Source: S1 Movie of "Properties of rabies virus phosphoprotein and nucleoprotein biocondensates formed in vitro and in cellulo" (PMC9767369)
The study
Rabies virus transcribes and replicates its genome in cytoplasmic viral factories called Negri bodies. The authors study how P and N contribute to these compartments, using infected cells, transfected cells and purified proteins in solution.

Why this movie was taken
It belongs to the cell-free experiments on P alone; there are no cells, N or RNA in the field. Purified recombinant P (20 µM, including 50 nM P labelled with the dye Cy3) is mixed with the crowding agent PEG 8000 (3% in the caption; the methods give 5% for live imaging) in 125 mM NaCl, 20 mM Tris-HCl pH 7.5. Grey signal is Cy3-labelled P. Single panel, time-lapse epifluorescence, 63x oil objective. The methods give one image every 5 s for such recordings; no clock is printed and the delay after mixing is not stated. Scale bar 20 µm.

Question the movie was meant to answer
How is fluorescent P distributed in the crowded solution, and does its appearance, position or focus change over time?

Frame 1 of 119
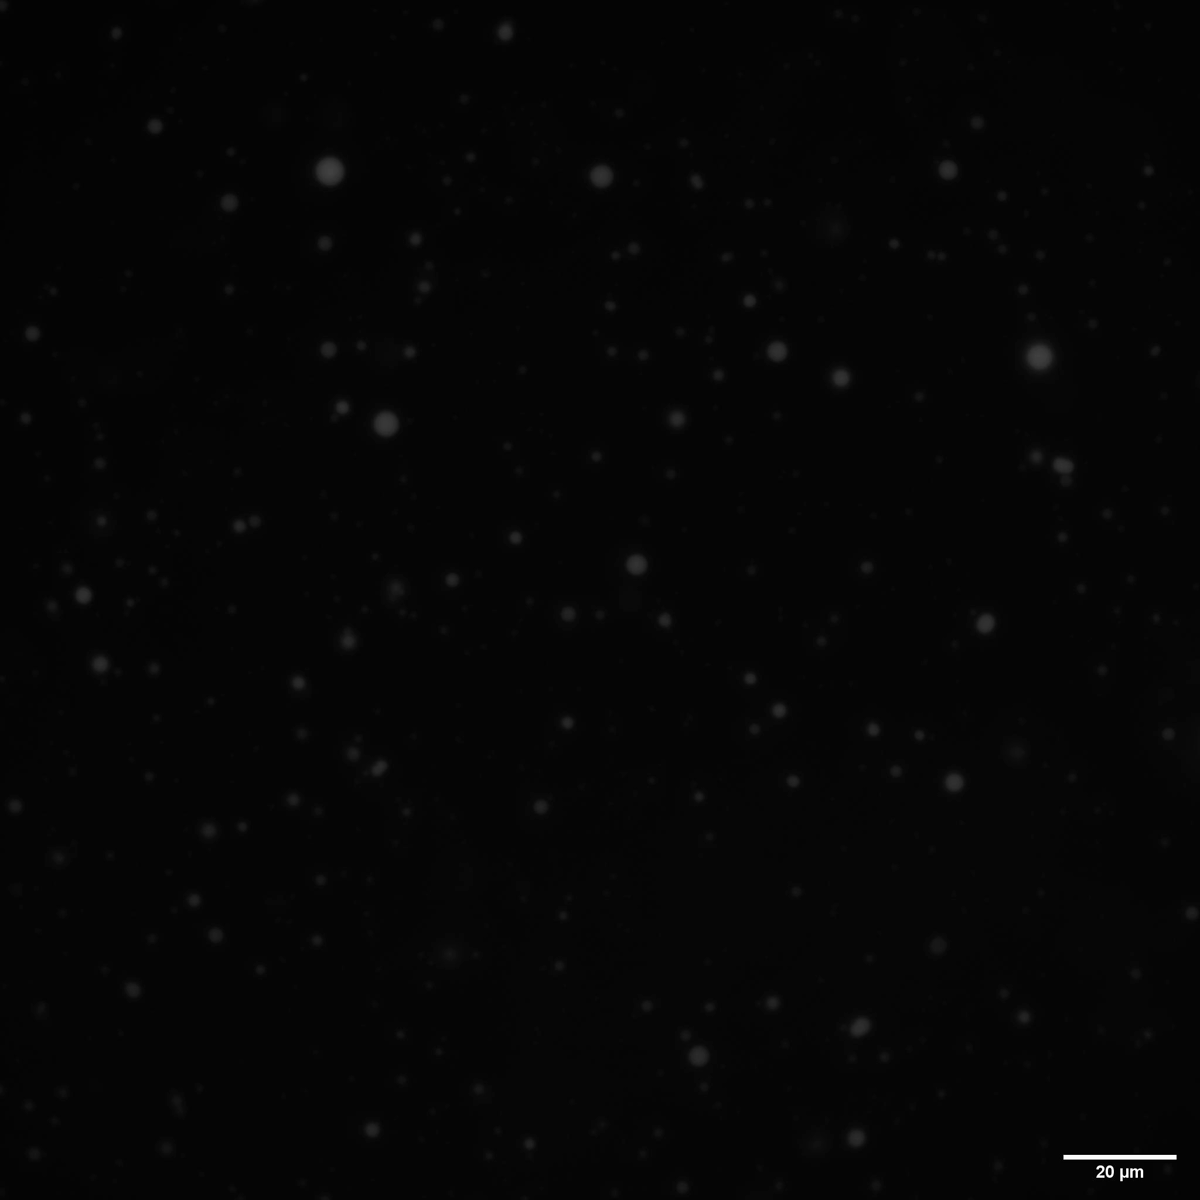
Rabies P has already separated from solution into many dense, protein-rich bodies, so demixing began before this frame. P is a dimer with a folded dimerization domain, a folded C-terminal domain that binds N-RNA, and long disordered stretches. In infected cells it bridges the polymerase L to the N-coated genome and keeps newly made N free of RNA. That many-sided, flexible build suits it to weak multivalent contacts, and PEG, by taking up volume, probably pushes P molecules together strongly enough for those contacts to condense it without N or RNA. Only about one P in 400 carries Cy3, so the signal traces where P concentrates.

The bodies are round, from specks near the resolution limit to spheres about 5 µm across, in a dark surrounding phase that is presumably poorer in P. Roundness suggests surface tension and a liquid interior, but one frame cannot prove it. A few bodies touch as doublets, which may be fusing, sticking or merely overlapping in projection. Blurred ones lie out of focus, so P bodies occupy several depths and may still be sinking toward the glass. The recording will test whether they settle, meet and fuse, grow, or stay unchanged.

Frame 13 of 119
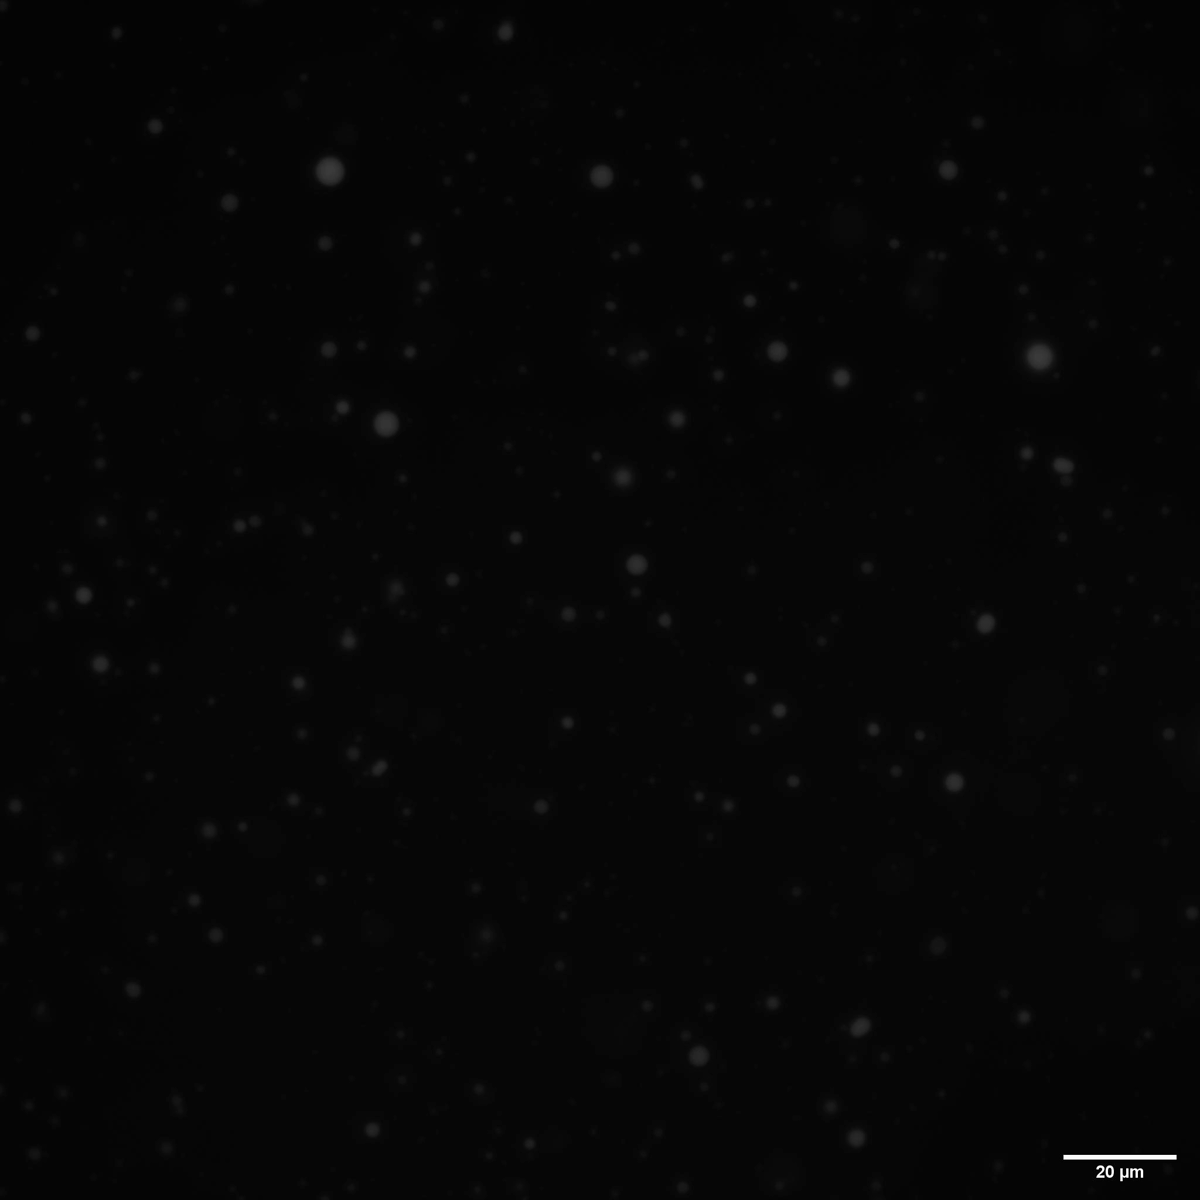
P condensates are sinking out of the bulk and coming to rest at the focal plane, presumably the glass, because the protein-rich phase is denser than the PEG solution. The clearest case, near the centre, first shows as a wide, faint disc, then shrinks and brightens into an almost sharp body within about 30 s at the stated 5 s interval. This is focus improving as it descends, rather than new condensation or growth. The approach can reverse: in the upper right, a two-lobed body resolves on and off for about 20 s, turning as it drifts, then blurs away. Its lobes turn together and it is free of the glass, so neither overlap nor pinning readily explains why it has not rounded up; P may be viscous or gel-like.

Those already in focus hold their position and size for the whole minute, so they probably stick to the glass. That also means they rarely meet. Their Cy3 signal falls by about a tenth at constant size, most likely by bleaching. The settled doublets have not rounded up either. I see no clear fusion yet, so liquidity remains unproven.

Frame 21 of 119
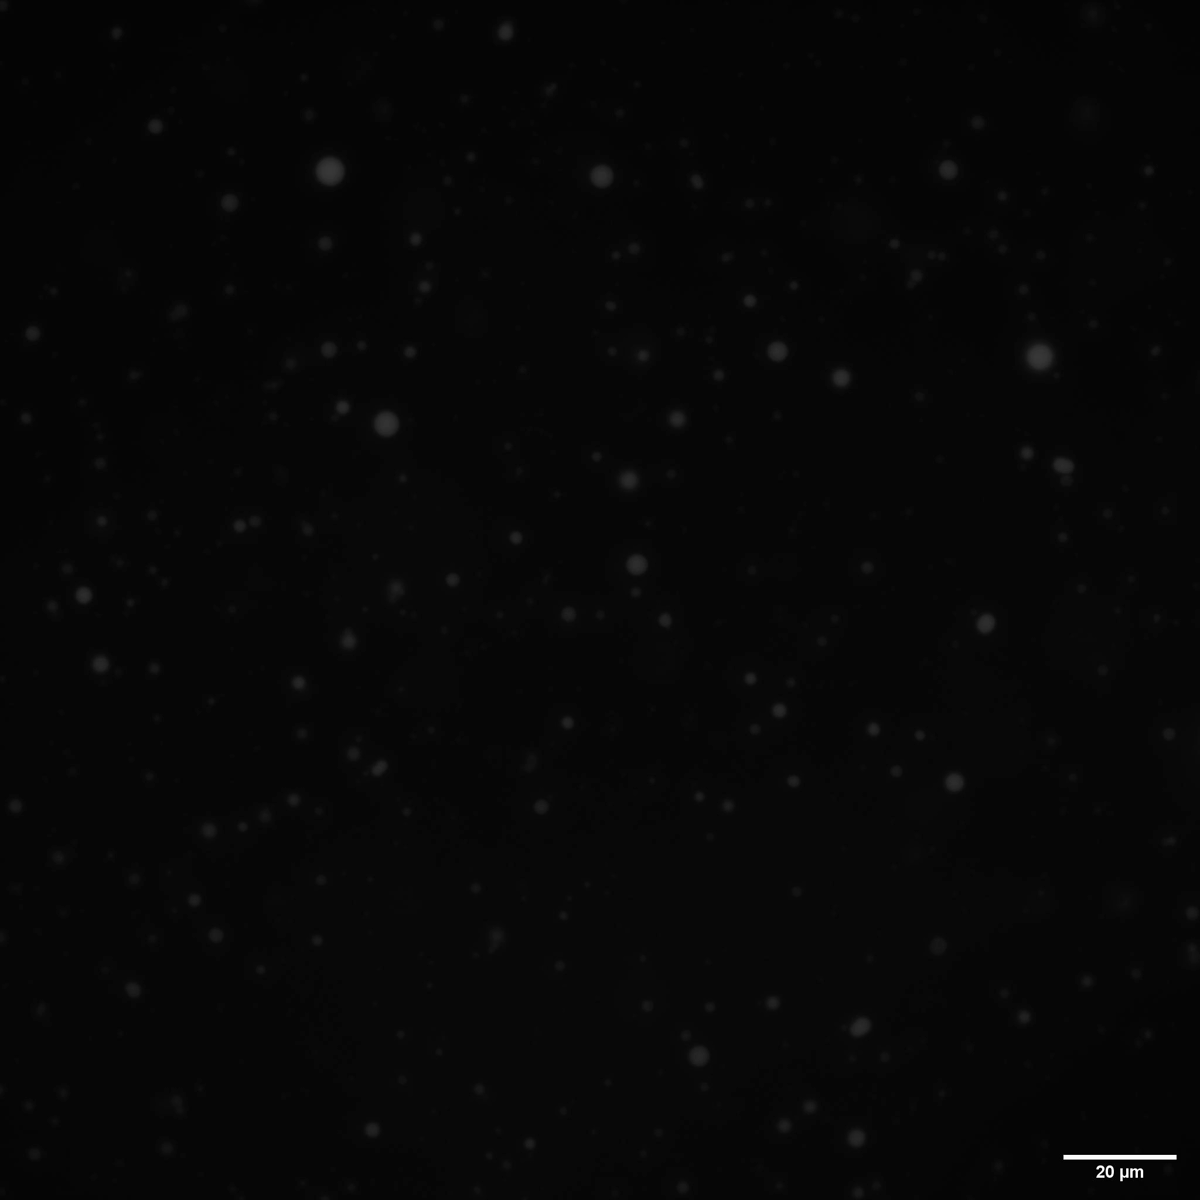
Sedimentation of the P condensates continues over these 40 s, with no clear growth or coarsening. The near-centre body that looked almost settled had not yet been captured: it blurs briefly, then sharpens about 1 µm to the side and stays there. The hovering upper-right doublet also returns toward focus for about 20 s and then blurs away again. Descent is therefore not strictly one-way, and Brownian motion or slow flow probably jostles a body near the glass until it adheres. Small bodies have newly come into focus elsewhere, while fresh faint discs show that more P-rich material remains overhead.

The large settled spheres keep their place and size, so there is no measurable sign of P still condensing onto them or passing from small bodies to large ones. Just above the centre, a blurred P body that had come down against a small settled one moves about 1 µm in a single 5 s step to lie over it. They then show as one sharp core, shifted only about 0.1 µm from the settled body, inside a halo that lasts the remaining 35 s. This is the best fusion candidate so far, but the halo means some P still lies out of the focal plane, so one body perched on another would look the same. The well-resolved doublets still have not rounded up.

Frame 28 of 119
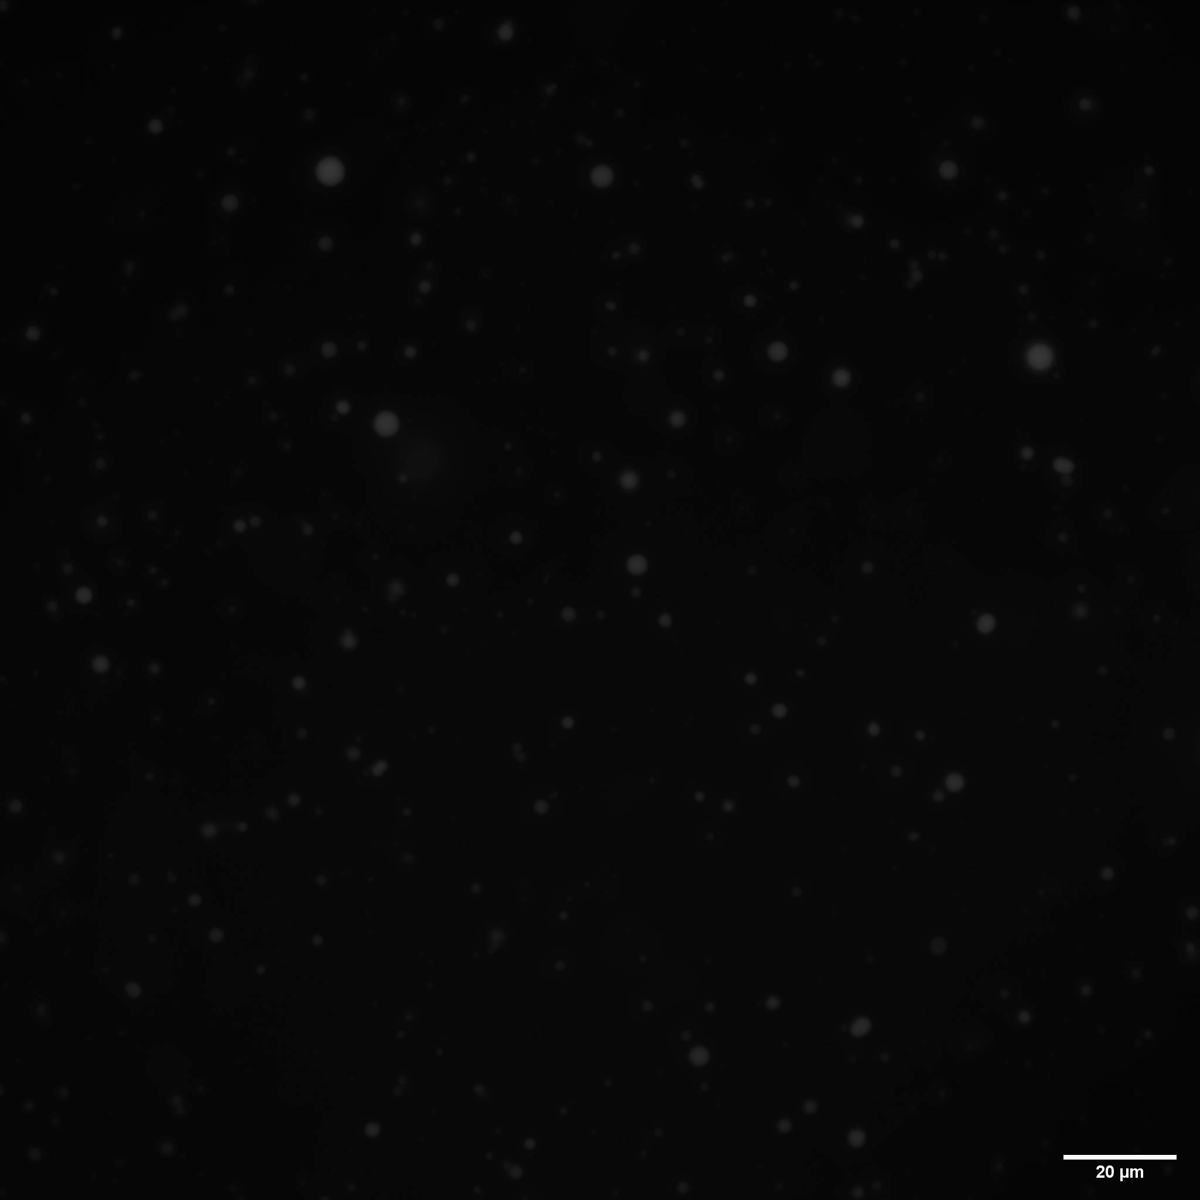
Rabies P condensates keep raining down, and the faint discs noted earlier are now arriving. In the upper right, a body that was wide and dim 35 s ago has become a compact spot at nearly the same place. This supports descent into focus over condensation at the glass, since a nucleating body should start as a small sharp point and grow. Nearby, the hovering doublet is captured after about 2 min of bobbing: it refocuses within about 15 s and then keeps its place. It still has two lobes about 1.5 µm apart, one less sharp, so they have stayed distinct both while free and after landing.

A larger P body is probably on its way: beside the big sphere left of centre, a broad, barely visible glow contracts and brightens but remains well out of focus. Because large bodies should sink faster than small ones, this late arrival probably started higher up. If it lands against the settled sphere, the pair will test whether P behaves as a liquid.

The big settled spheres still neither move nor measurably grow, and the right-hand doublet keeps its two-lobed outline. Some dim, small bodies shift or fade, so not all are anchored. I see no definite fusion.

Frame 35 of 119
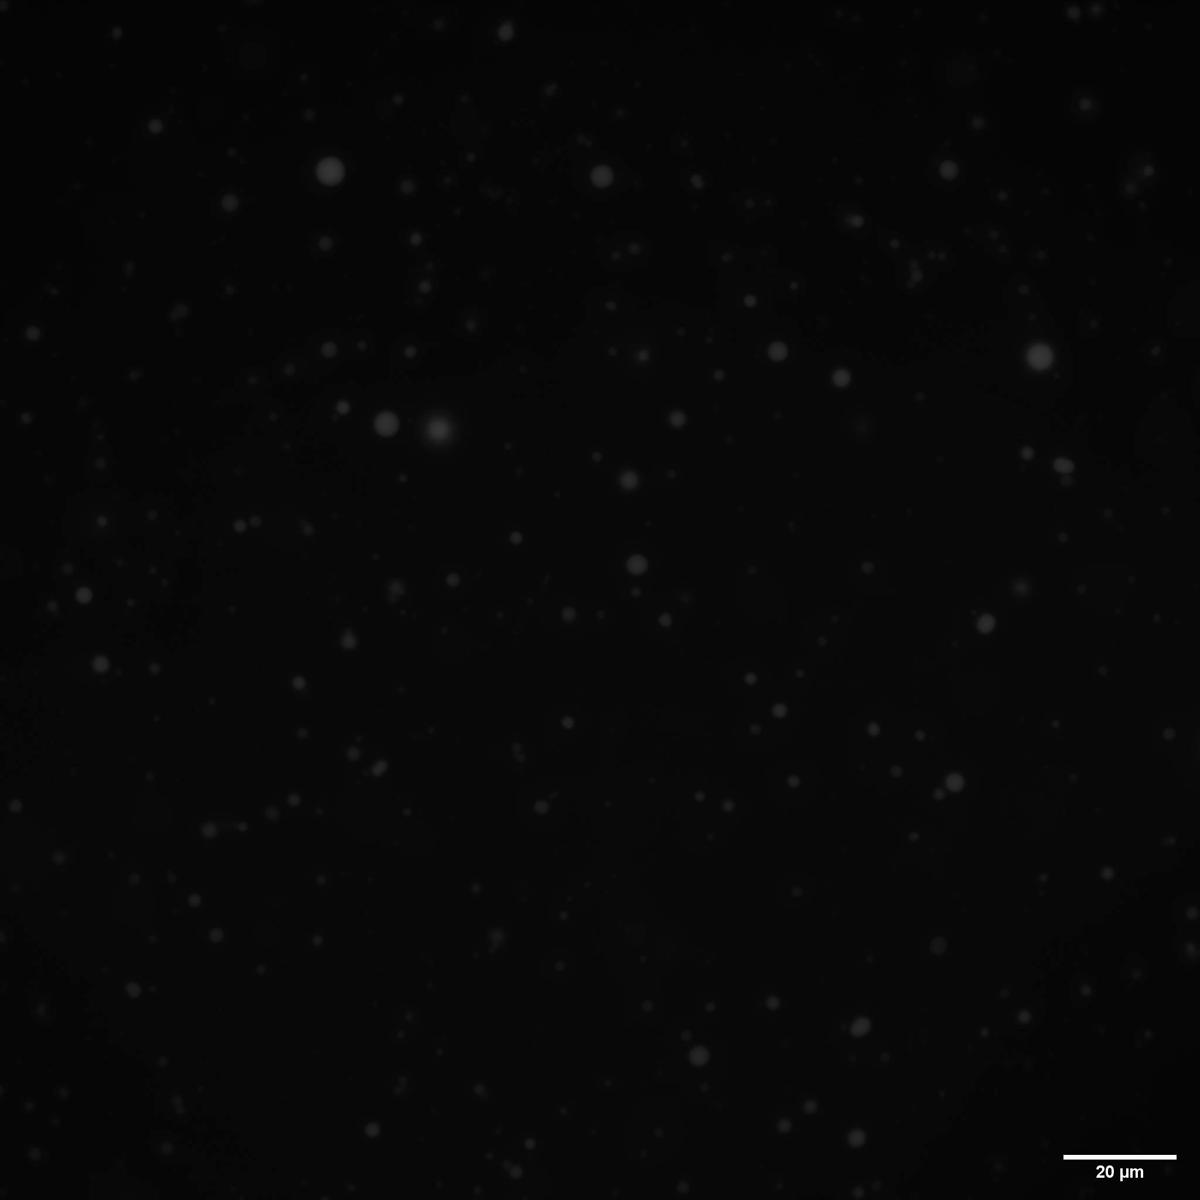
The large P condensate that was still overhead has now come down almost to the settled layer, contracting over 35 s from a barely visible glow into a bright core about 4-5 µm wide. Its halo shows it is not fully in focus, so the brightening reports descent rather than P condensing onto it. It also drifted about 6 µm sideways, quickly at first and then hardly at all. That slowing fits the extra drag on a sphere close to the glass, or the start of adhesion.

It stopped short of the big sphere beside it, with about 5 µm of open solution between their surfaces, so the hoped-for fusion test has not happened. Two smaller bodies, one up and left of it and one right of centre, also sharpened while shifting the same general way, which suggests slow flow carries the suspended P bodies.

The settled spheres keep their size and place, and the right-hand doublet stays two-lobed.

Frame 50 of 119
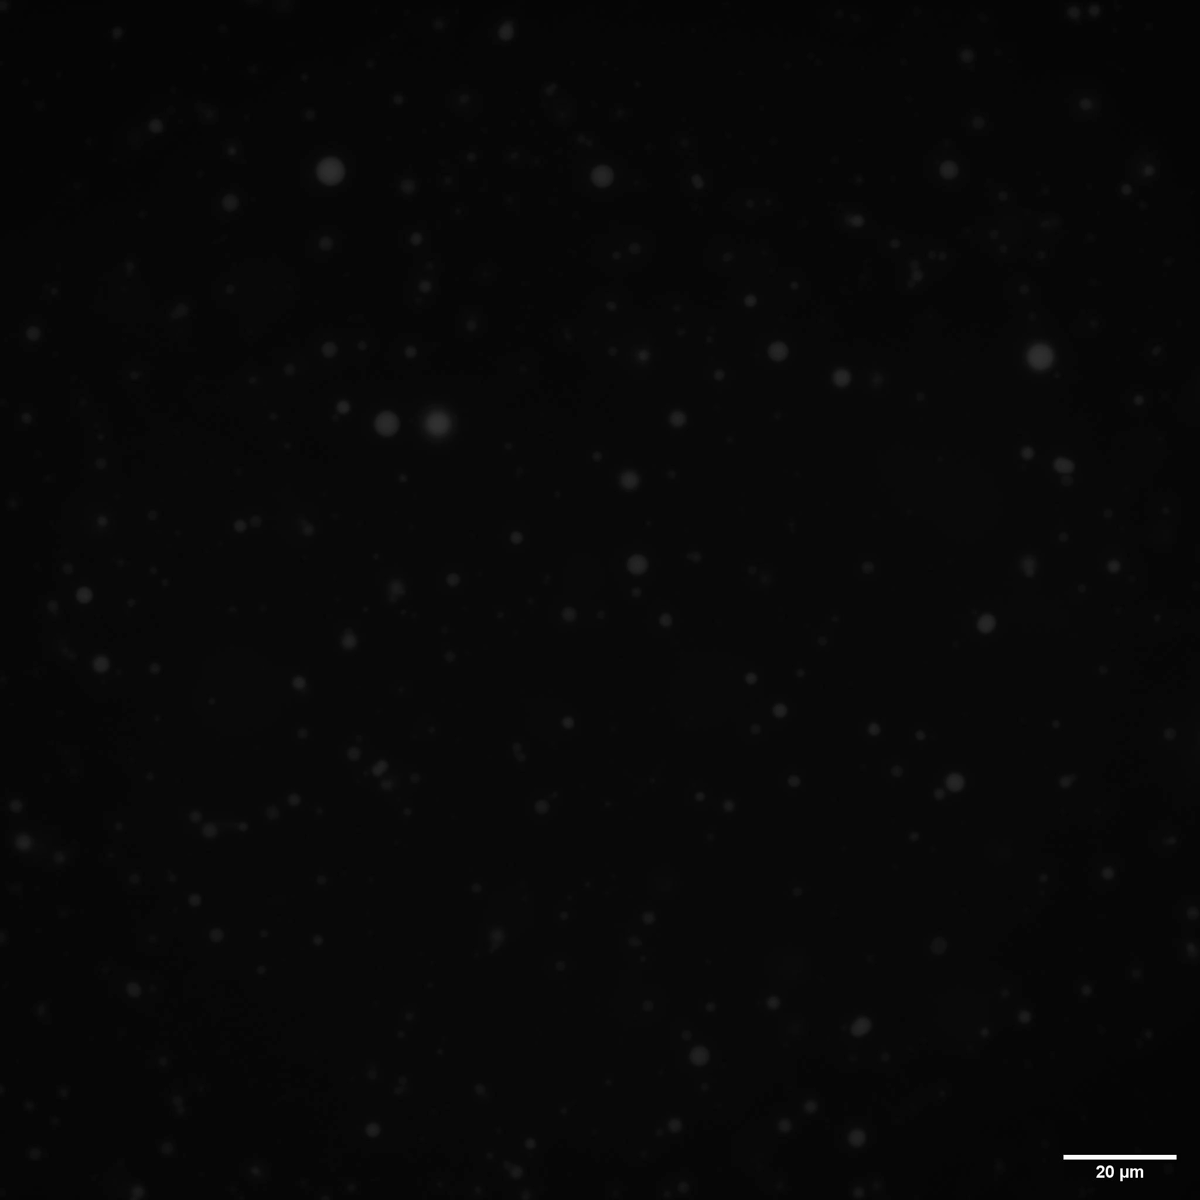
The large P condensate has finished its descent: it moved about 1 µm within the first 10 s, then held still for the remaining minute or so, probably stuck to the glass. It keeps a soft halo although its neighbour, equally wide, is sharp, so it probably sits higher, or the older sphere has flattened on the glass. It remains about 4-5 µm from its neighbour, so these two have not tested fusion.

Smaller P bodies are still arriving. One near the left edge first appears as a blurred patch and sharpens within about 20-35 s. Several suspended bodies on the right and along the top have moved the same way as they changed focus, which strengthens the case for slow flow.

Another small body came to rest beside the left-hand doublet without visibly merging. The right-hand doublet is still two-lobed after roughly 4 min; if its lobes truly touch, that points to slow relaxation or pinning. Early settled spheres have lost about a third of their Cy3 signal since the start but have neither grown nor shrunk, so bleaching is likelier than P leaving. P's gain in this plane is mainly by sedimentation.

